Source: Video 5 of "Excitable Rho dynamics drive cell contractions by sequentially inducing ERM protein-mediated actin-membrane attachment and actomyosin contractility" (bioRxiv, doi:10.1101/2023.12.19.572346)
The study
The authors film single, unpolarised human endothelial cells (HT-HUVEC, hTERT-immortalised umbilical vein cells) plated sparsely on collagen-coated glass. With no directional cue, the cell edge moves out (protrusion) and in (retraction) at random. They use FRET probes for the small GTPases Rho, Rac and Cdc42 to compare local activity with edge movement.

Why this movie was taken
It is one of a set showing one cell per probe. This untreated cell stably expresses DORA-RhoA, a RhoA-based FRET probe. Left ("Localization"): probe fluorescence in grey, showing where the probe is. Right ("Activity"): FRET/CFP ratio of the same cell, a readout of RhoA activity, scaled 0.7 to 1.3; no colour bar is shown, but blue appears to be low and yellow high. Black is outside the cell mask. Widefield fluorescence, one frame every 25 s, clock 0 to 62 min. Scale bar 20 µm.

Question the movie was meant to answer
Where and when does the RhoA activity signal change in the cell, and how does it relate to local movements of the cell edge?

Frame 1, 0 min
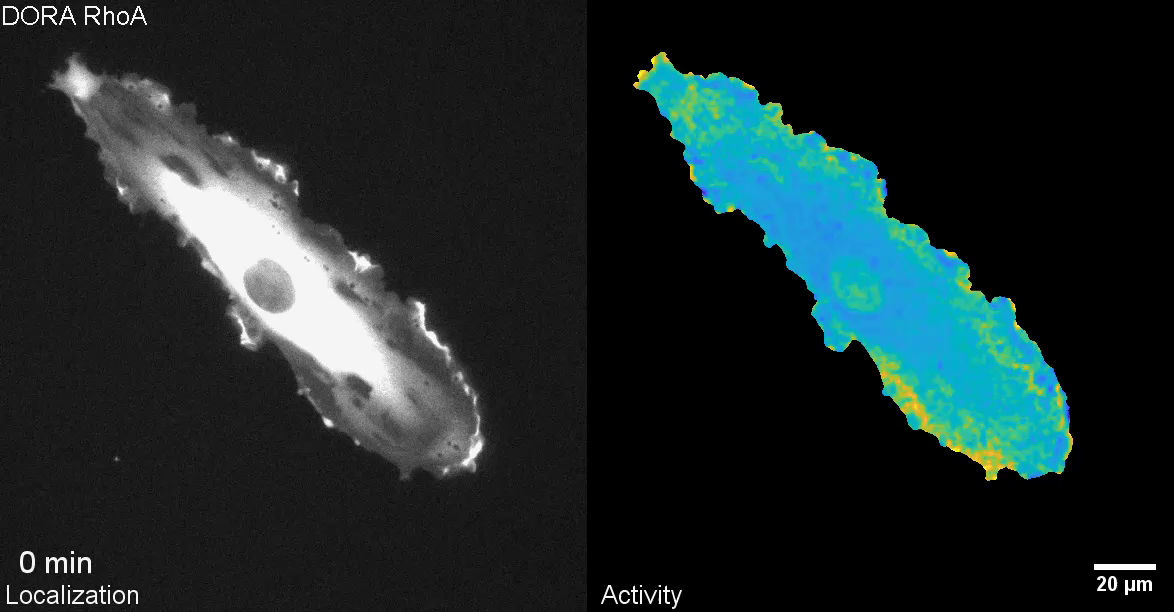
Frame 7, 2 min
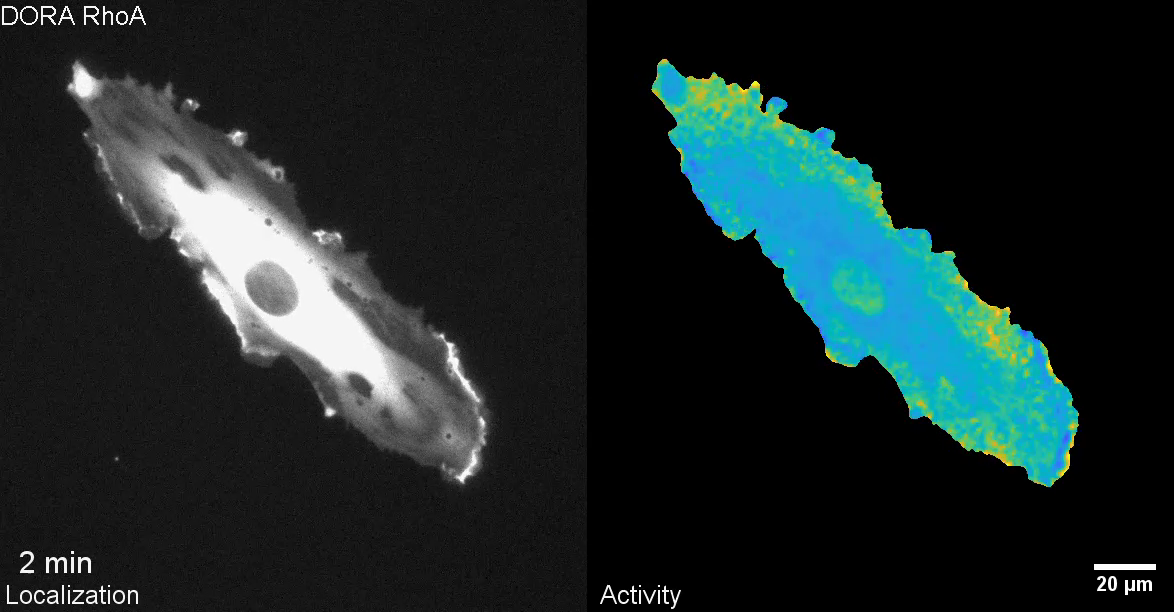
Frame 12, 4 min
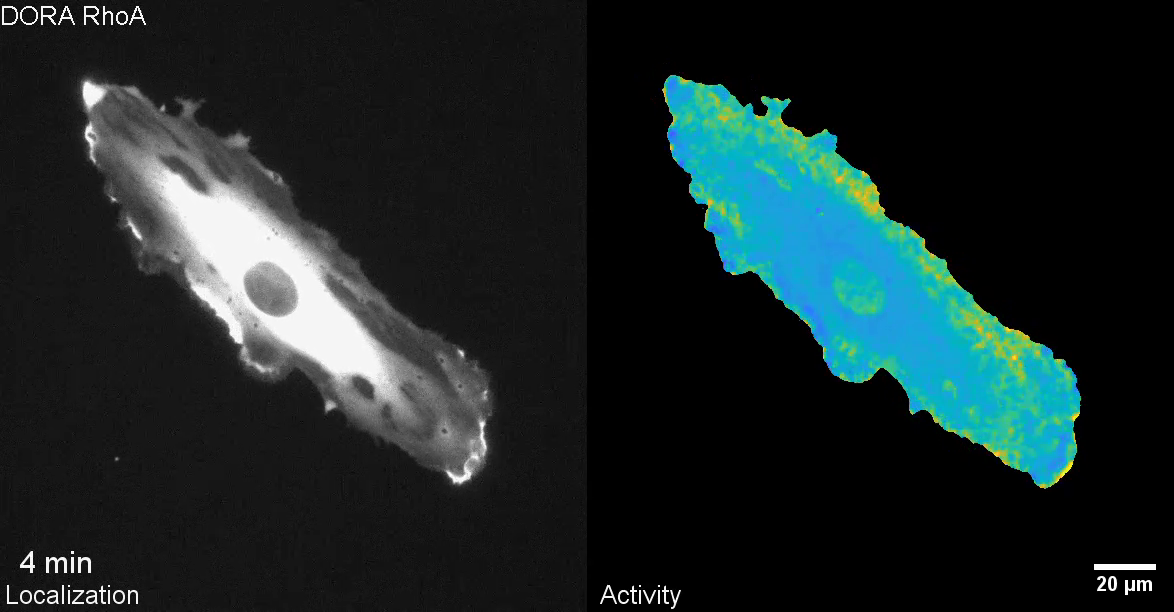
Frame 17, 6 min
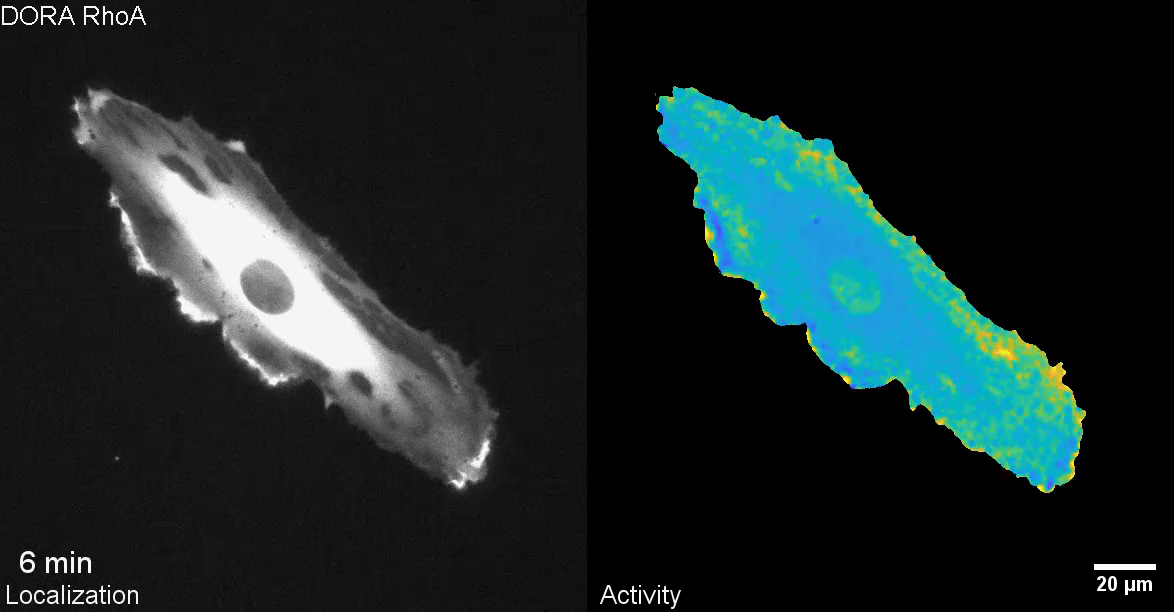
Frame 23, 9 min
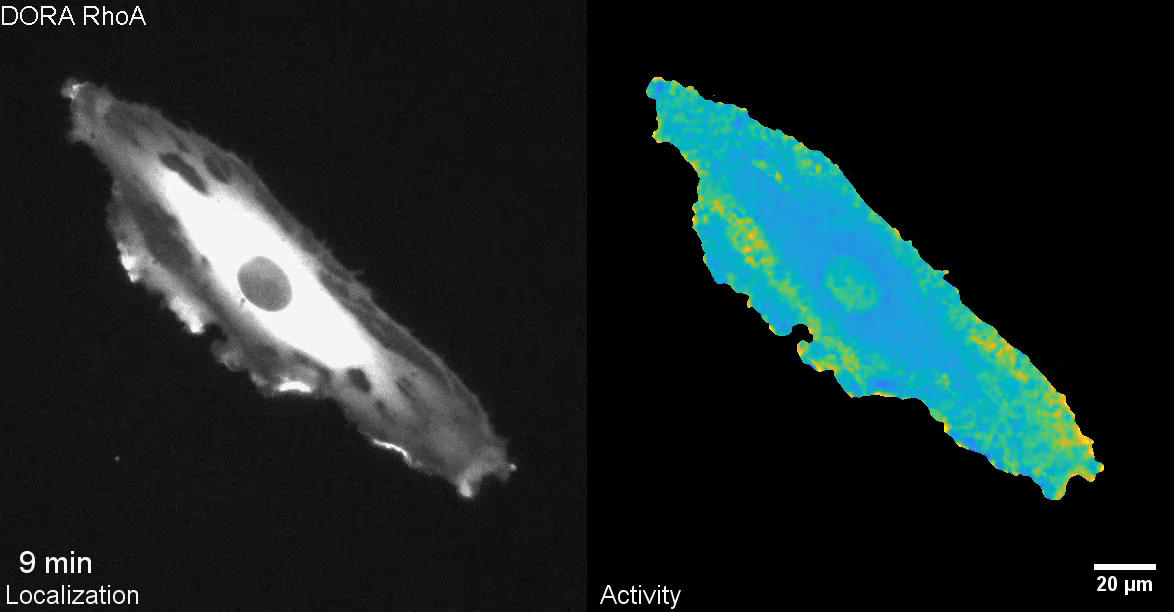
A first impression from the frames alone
Opposite flanks exchange activity and edge movement in antiphase. Seen: the strongly active, withdrawing side alternates while the other side mostly spreads, with exchanges near 11, 27 and 39 min and a weaker one near 53 min; the notes report a strong negative correlation of mean edge velocities. The nucleus hardly moves, so whole-cell displacement does not readily explain it. Inference: membrane tension, cytoplasmic flow, a stress-fibre network spanning the cell or a limiting regulator could couple sides tens of micrometres apart. Two slow rhythms could also be out of step by chance over so few cycles.

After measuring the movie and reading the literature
Opposite cell sides advance and retreat in turn
In one of six blood-vessel cells examined, the two long sides swapped roles four times in an hour, one spreading while the other showed high RhoA signal and pulled back; whether the sides influence each other was not tested, and the other cells gave mixed results.

The alternation is real in this cell; that one side drives the other is untested. Proof would need many cells compared with unrelated pairs, and a push on one flank. The first could be tried on six cells only and came out mixed; the second is not in these movies.

What is seen: this spindle-shaped cell does not move its edge independently all round. While the lower-left flank spreads, the upper-right withdraws, then they swap, at about 10.5, 25.4, 38.5 and 52.2 min. All four reversals are paired within 1.4 min, and the flank velocities are near mirror images (r = -0.89, opposite sign in 97% of frames). Outline overlays show a strip gained on one side and lost on the other. The field is still and the nucleus wanders 2-3 µm while the centroid swings up to 7 µm. Total width grew from 42 to 50 µm in the first 15 min and was then nearly steady.

RhoA signal is high on the flank that retracts. Uncorrected, it switches before the edges in four of four exchanges; corrected for brightness and depth, in three of four. The correction matters, because this probe reads high where the cell is dim (Supp. Fig. 1) and the retracting flank tends to be dimmer. The link to edge motion survives it (-0.88).

Is it coupling? For: paired reversals, anticorrelation deepest directly opposite, and a standing rather than circulating main mode. Against: one preselected cell with 2.25 cycles; 9% of arbitrary time shifts give r of -0.7 or lower; one activity surrogate test fails at 0.059; RhoA activity visibly travels round the lower tip. Elsewhere, opposite edges are more opposed than the between-cell 5th percentile in two of five cells. Long-axis flanks are opposed in the Cdc42 and Rac cells (-0.74, -0.63), weakly in the RhoA2G cell (-0.31), and move together in the RhoB cell (+0.44). Opposite activity is anticorrelated in the RhoA2G cell (-0.52) and positively correlated in the RhoB cell (+0.34). Some opposition may therefore be generic area exchange; the clean alternation is one cell of the five given the same flank test.

The paper plots this cell in Fig. 2d without remarking on the alternation in the passages read. The nearest opened work describes and models melanoma lamellipodia oscillating out of phase at opposite ends; long-range Rac-Rho activation through tension is known from optogenetics. What is left is a transverse version with a RhoA readout, in one cell. The authors' 29-40 cells per probe could settle whether it is common.

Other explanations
1) Two slow rhythms in antiphase by luck: about 30%. For: if both share a 28 min period, being within 1.4 min of antiphase has roughly a 1 in 10 chance (inference), the pattern was preselected, and unrelated cell pairs reach r = -0.76 in the cone test. Against: 4 of 4 paired reversals, surrogate P 0.0002, circular shift 0.013; a shared period itself would need a reason. 2) A RhoA/retraction wave travelling round the perimeter, giving antiphase without a link across the cell: about 15% as the whole cause. For: activity travels along the upper-right flank and round the lower tip at 5-25 min; mode -3 0.17 against +3 0.01; Rac and RhoA2G cells show the best-correlated position moving 70-90 degrees in 12.5 min. Against: balanced +1/-1 modes; phase order breaks on the lower-left flank; best shift jumps to 160-170 degrees. A standing and travelling mixture is likely. 3) Generic area limit: counted within coupling, since it links the sides without any specific signal. With a best-chosen axis, 4 of 5 other cells fall below the between-cell 1st percentile of -0.59, so moderate opposition is common, although the best axis and net migration inflate this. 4) Drift, rigid shift or FRET thickness artefact for the edge alternation: below 5%; the bias may add to the activity amplitude.

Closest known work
Nearest: PMC5436877 (opened at passages), describing melanoma cells with two lamellipodia at opposite ends oscillating out of phase and modelling this by Rac/Rho, limited pools and ECM feedback. Same: antiphase protrusion and retraction at opposed edges, tied to GTPases. Left as new: long flanks instead of ends, an unguided endothelial cell, and a RhoA FRET readout, in one cell. Its experimental source (Park et al. 2017) did not turn up in my search. PMC13279283 (opened at passages): optogenetic Rac raises Rho on the opposite side through membrane tension, and Rho raises Rac distally, mainly in HL-60 and T cells; a possible mechanism, no spontaneous alternation in the passages read. PMC11378911 (opened at passages): published version of the source. Abstract only: PMC7380942 (periodic RhoGTPase waves between front and rear), PMC10014943 (Rac/Rho oscillation model).

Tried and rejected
First nuclear track locked onto a wrong dark spot and misplaced the axis (redone). My earlier statement that brightness rises and falls together on both flanks (+0.87) is withdrawn: detrended it is +0.24, so a shared slow trend made most of it. My earlier statements that total width is constant and that the nucleus stays within a micrometre are narrowed. Best-axis cone correlations were set aside as inflated and replaced by averaged, detrended sectors and long-axis flanks. A pure rotating wave is disfavoured, not excluded. Colour-to-ratio inversion assumes a parula-like map (mean colour error about 13 of 255): signs and timing are relied on, amplitudes are approximate. Nine of the other movies (7-15) were not opened (limit of five).

